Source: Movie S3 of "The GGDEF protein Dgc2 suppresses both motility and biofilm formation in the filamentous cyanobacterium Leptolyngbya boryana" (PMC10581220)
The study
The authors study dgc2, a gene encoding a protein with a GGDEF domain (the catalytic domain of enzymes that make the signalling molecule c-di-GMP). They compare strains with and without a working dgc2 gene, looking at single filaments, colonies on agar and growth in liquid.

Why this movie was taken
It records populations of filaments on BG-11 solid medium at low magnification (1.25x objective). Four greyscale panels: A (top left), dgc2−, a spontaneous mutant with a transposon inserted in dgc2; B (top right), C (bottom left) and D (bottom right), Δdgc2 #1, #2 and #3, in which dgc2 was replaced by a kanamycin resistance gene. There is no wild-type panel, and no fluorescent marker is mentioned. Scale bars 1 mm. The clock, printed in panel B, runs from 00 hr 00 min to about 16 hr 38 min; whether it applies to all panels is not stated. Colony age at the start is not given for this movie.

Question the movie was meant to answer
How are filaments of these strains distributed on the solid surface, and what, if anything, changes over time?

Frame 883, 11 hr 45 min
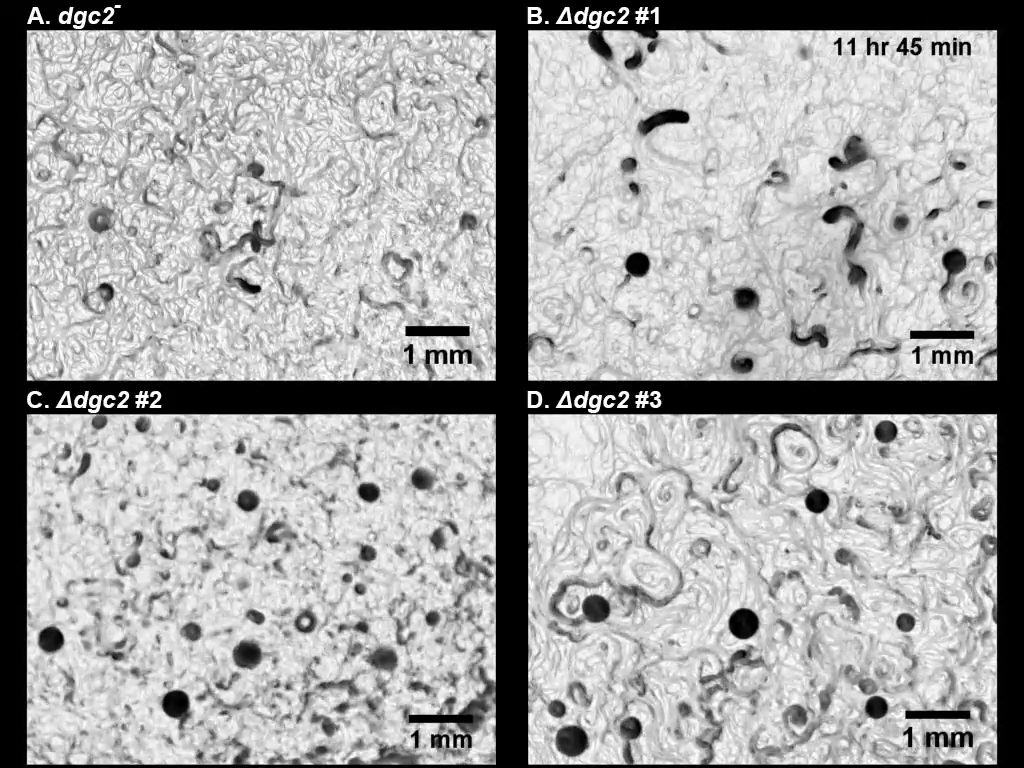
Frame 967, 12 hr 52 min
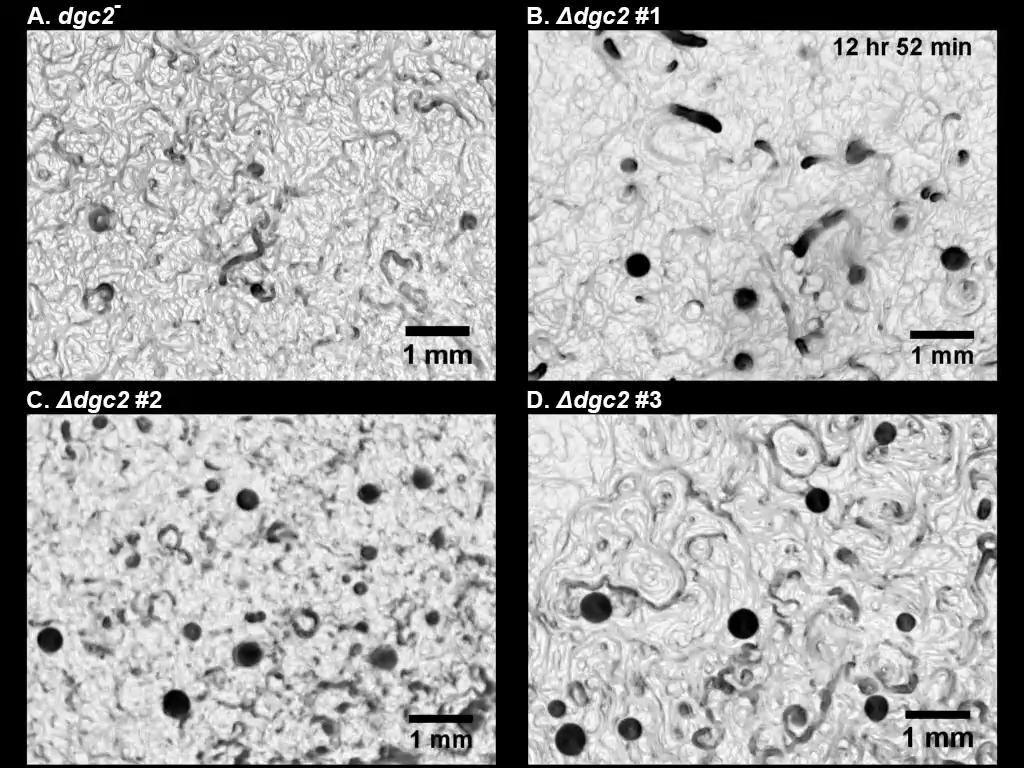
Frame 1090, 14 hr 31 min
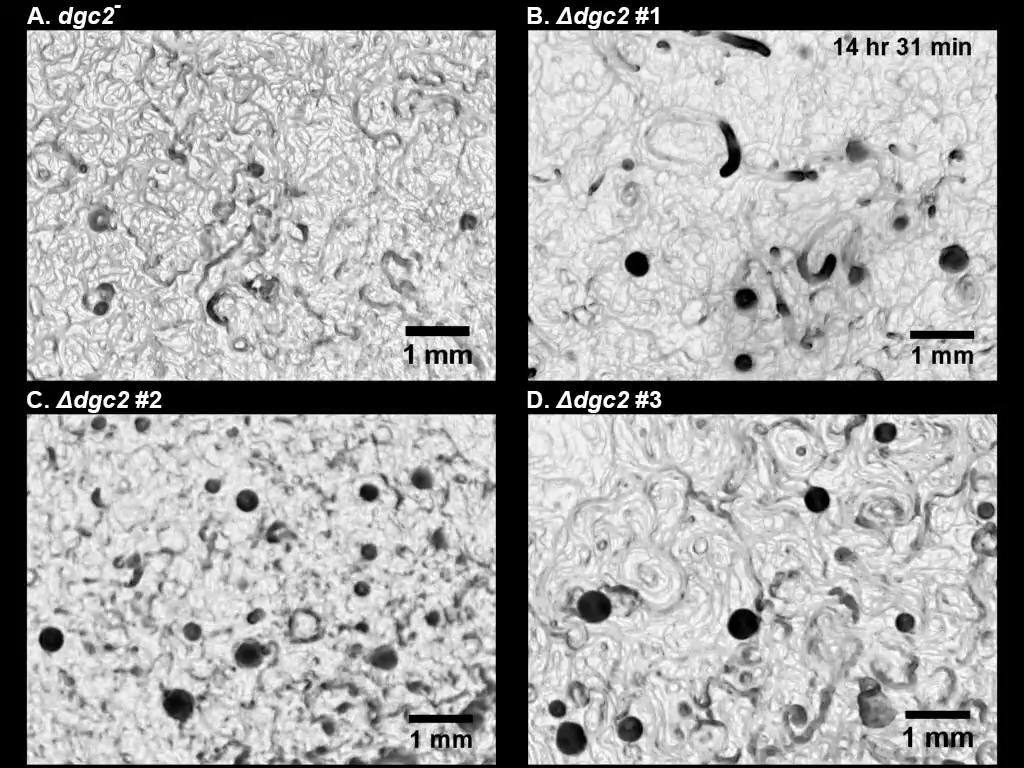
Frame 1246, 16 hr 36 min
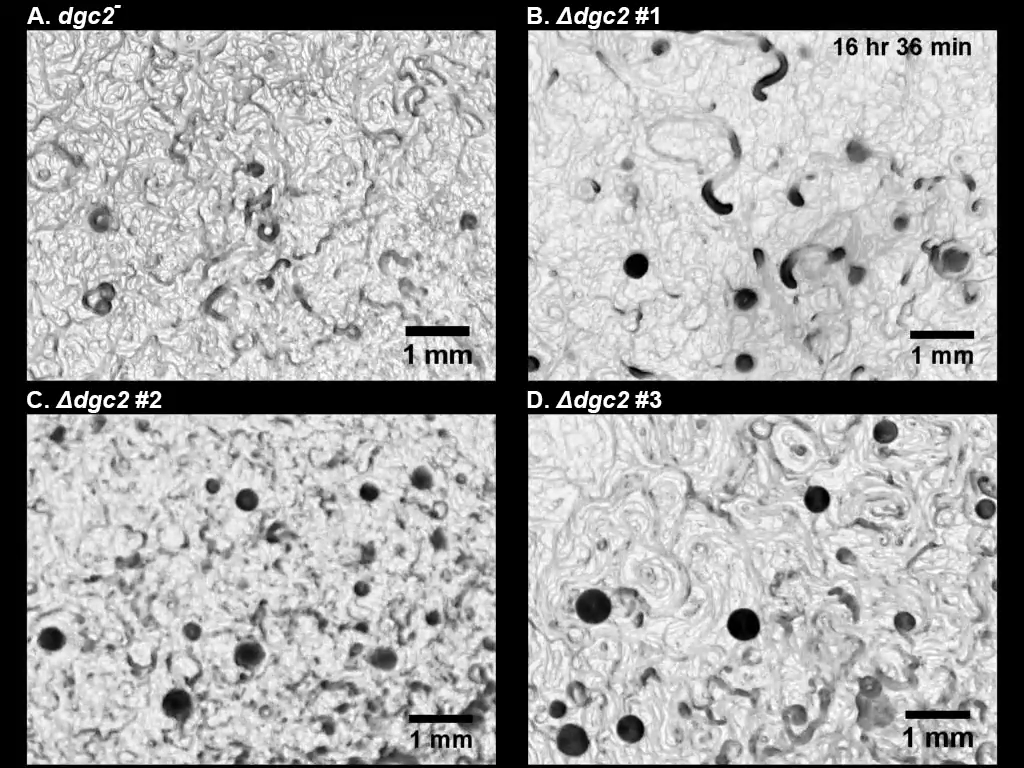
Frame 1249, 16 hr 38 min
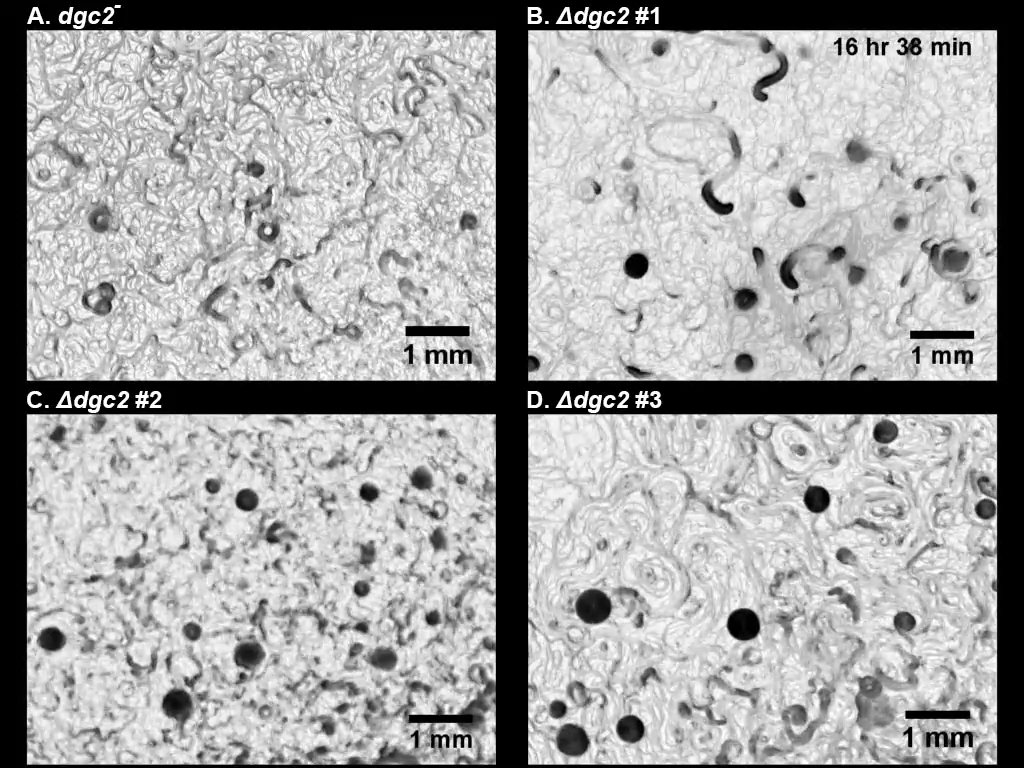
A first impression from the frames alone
A disc that was stable for hours disperses after its internal circulation reverses. Seen: the disc stays dense for many hours and enlarges slightly as the neighbouring coil disappears. It then pales, widens from about 0.45 to 0.55 mm and becomes ragged with a bundle at its edge. From the paper's close-up, as recorded in the notes, its circling switches from counterclockwise to clockwise at about 14:00, before the paling. Inference: reversal may mix filaments of opposite heading, lowering alignment until the stack spreads into fewer layers. Capture of a coil with a different handedness could have set up the conflict. This would be an internal failure mode of a living vortex and not erosion from outside.

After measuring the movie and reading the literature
Reversed vortex spreads out, already reported
One swirling disc of gliding bacterial threads slowed for about three hours, switched from counterclockwise to clockwise, and at about the same time began to spread and pale; the authors already report the switch and the collapse, and part of the later paling is a brightness step in the recording.

Discs in this movie are stacks of gliding filaments that circle for hours. The one at the right of dgc2-deletion #1 does pale, widen and break up near the end. It is the disc the authors show in Movie S6C. One caution comes first: at about 899 min the whole panel brightens in a single step and five discs that do not spread also pale, so part of the late paling is an artefact.

The onset is earlier and real. Before the step the centre fell from 0.92 to 0.64 in darkness while other discs hardly changed. I measured rotation by angular cross-correlation in rings. The disc turned counterclockwise, slowed from about 160-170 min as a bundle from the neighbouring coil approached and joined, and stalled inside near 200 min while outer rings crept on. Most rings changed sign at 334-353 min. Area began to rise at 344 min and the centre to pale at 342. Reversal and spreading coincide within about ten minutes; which comes first is not resolved. Whether material is conserved is also open: integrated darkness is flat in the close-up but falls in the main movie.

Mixing of opposite headings is not favoured: outer rings mostly kept one direction before the flip and were coherently clockwise during spreading. In strain #1, 3 of 3 discs confirmed as turning clockwise were spreading. Several results limit this. A panel D disc pales before clear clockwise motion. Two discs fail while counterclockwise, in S7 and in panel A. The automated census is weak, since at least 3 of its 7 clockwise runs are comets or bundles circling a disc. Reversal may be a symptom of a vortex that was already failing after the merger. No filament was tracked, so cause is untested.

The event is in the paper. Its text, the Fig. 6B legend and the Movie S6 legend report an ambiguous phase, a change to clockwise at about 350 min and immediate collapse. Figures S6 to S10 add no measurement of it. Pseudanabaena discs change direction only after mergers, with no preferred direction; Lyngbya filaments turn with a fixed hand on dry agar. What is left as new is timing in one disc, so I score it low. Filament tracking in many clockwise and counterclockwise discs would test the cause.

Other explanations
1. The absorbed bundle (about 20-25% added darkness) starts a failure in which reversal is one step. About 50%, compatible with the above. For: slowing at 160-170 min as the bundle approaches, core stalls first. Against: about 120 min of stable area follow; S6A took comets and stayed CCW. Handedness of the coil was not measured.

2. Mixing of opposite headings (the reader's). About 10%. Against: outer-band CW share mostly 0.1-0.3 before the flip (S6A mostly 0.1-0.25 in its two inner bands, up to 0.5 elsewhere), and flow is one-directional afterwards. For: one bin of 0.45, and 0.4-0.5 in the innermost band from about 175 min, which could be mixing or no motion.

3. Brightness change. It is real at 899 min and explains part of the later paling, but not the onset at 842 min: other discs steady, no step then. As the explanation of the onset, below 5%.

4. Erosion or collision from outside at onset. About 10%; only a small comet passed above at 335-345 min.

5. Sampling alias of direction. Below 5%: about 5 degrees per sampled frame, smooth passage through zero.

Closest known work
PMC10581220 (source, opened): nearest; same disc, same reversal and collapse, same claim that CCW is stable and CW is not. Left as new: only measurements (area, timing, radial slow-down).

PMC8365994 (Pseudanabaena, opened): direction changes only exceptionally, after a wandering cluster merges; comet collision can collapse a disc. Differs: about equal CW and CCW, no handed stability.

PMC12956854 (Lyngbya chiral gliding, opened): filaments turn right on dry agar, left only when backtracking. Differs: single filaments, other species.

Flavobacterium johnsoniae vortices (source ref. 54, not opened, as described): CCW vortices move CW just before stopping.

PMC12286601 (Fluctiforma, abstract only): filament reversals, no discs.

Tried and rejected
Conserved mass during spreading, which my first draft claimed: withdrawn, because main-movie integrated darkness falls about 19% by 885 min. My first draft also blamed the step at S6C 400 min on masks: wrong, it is a panel-wide brightness step; areas after it are not used. First census used wrong panel bounds, redone. Automated CW runs of (900,222), (856,149) after 465 min and C (367,493) are circling comets or bundles. S7 rotation before about 340 min discarded for failed tracking. Frame 1090 as onset rejected.

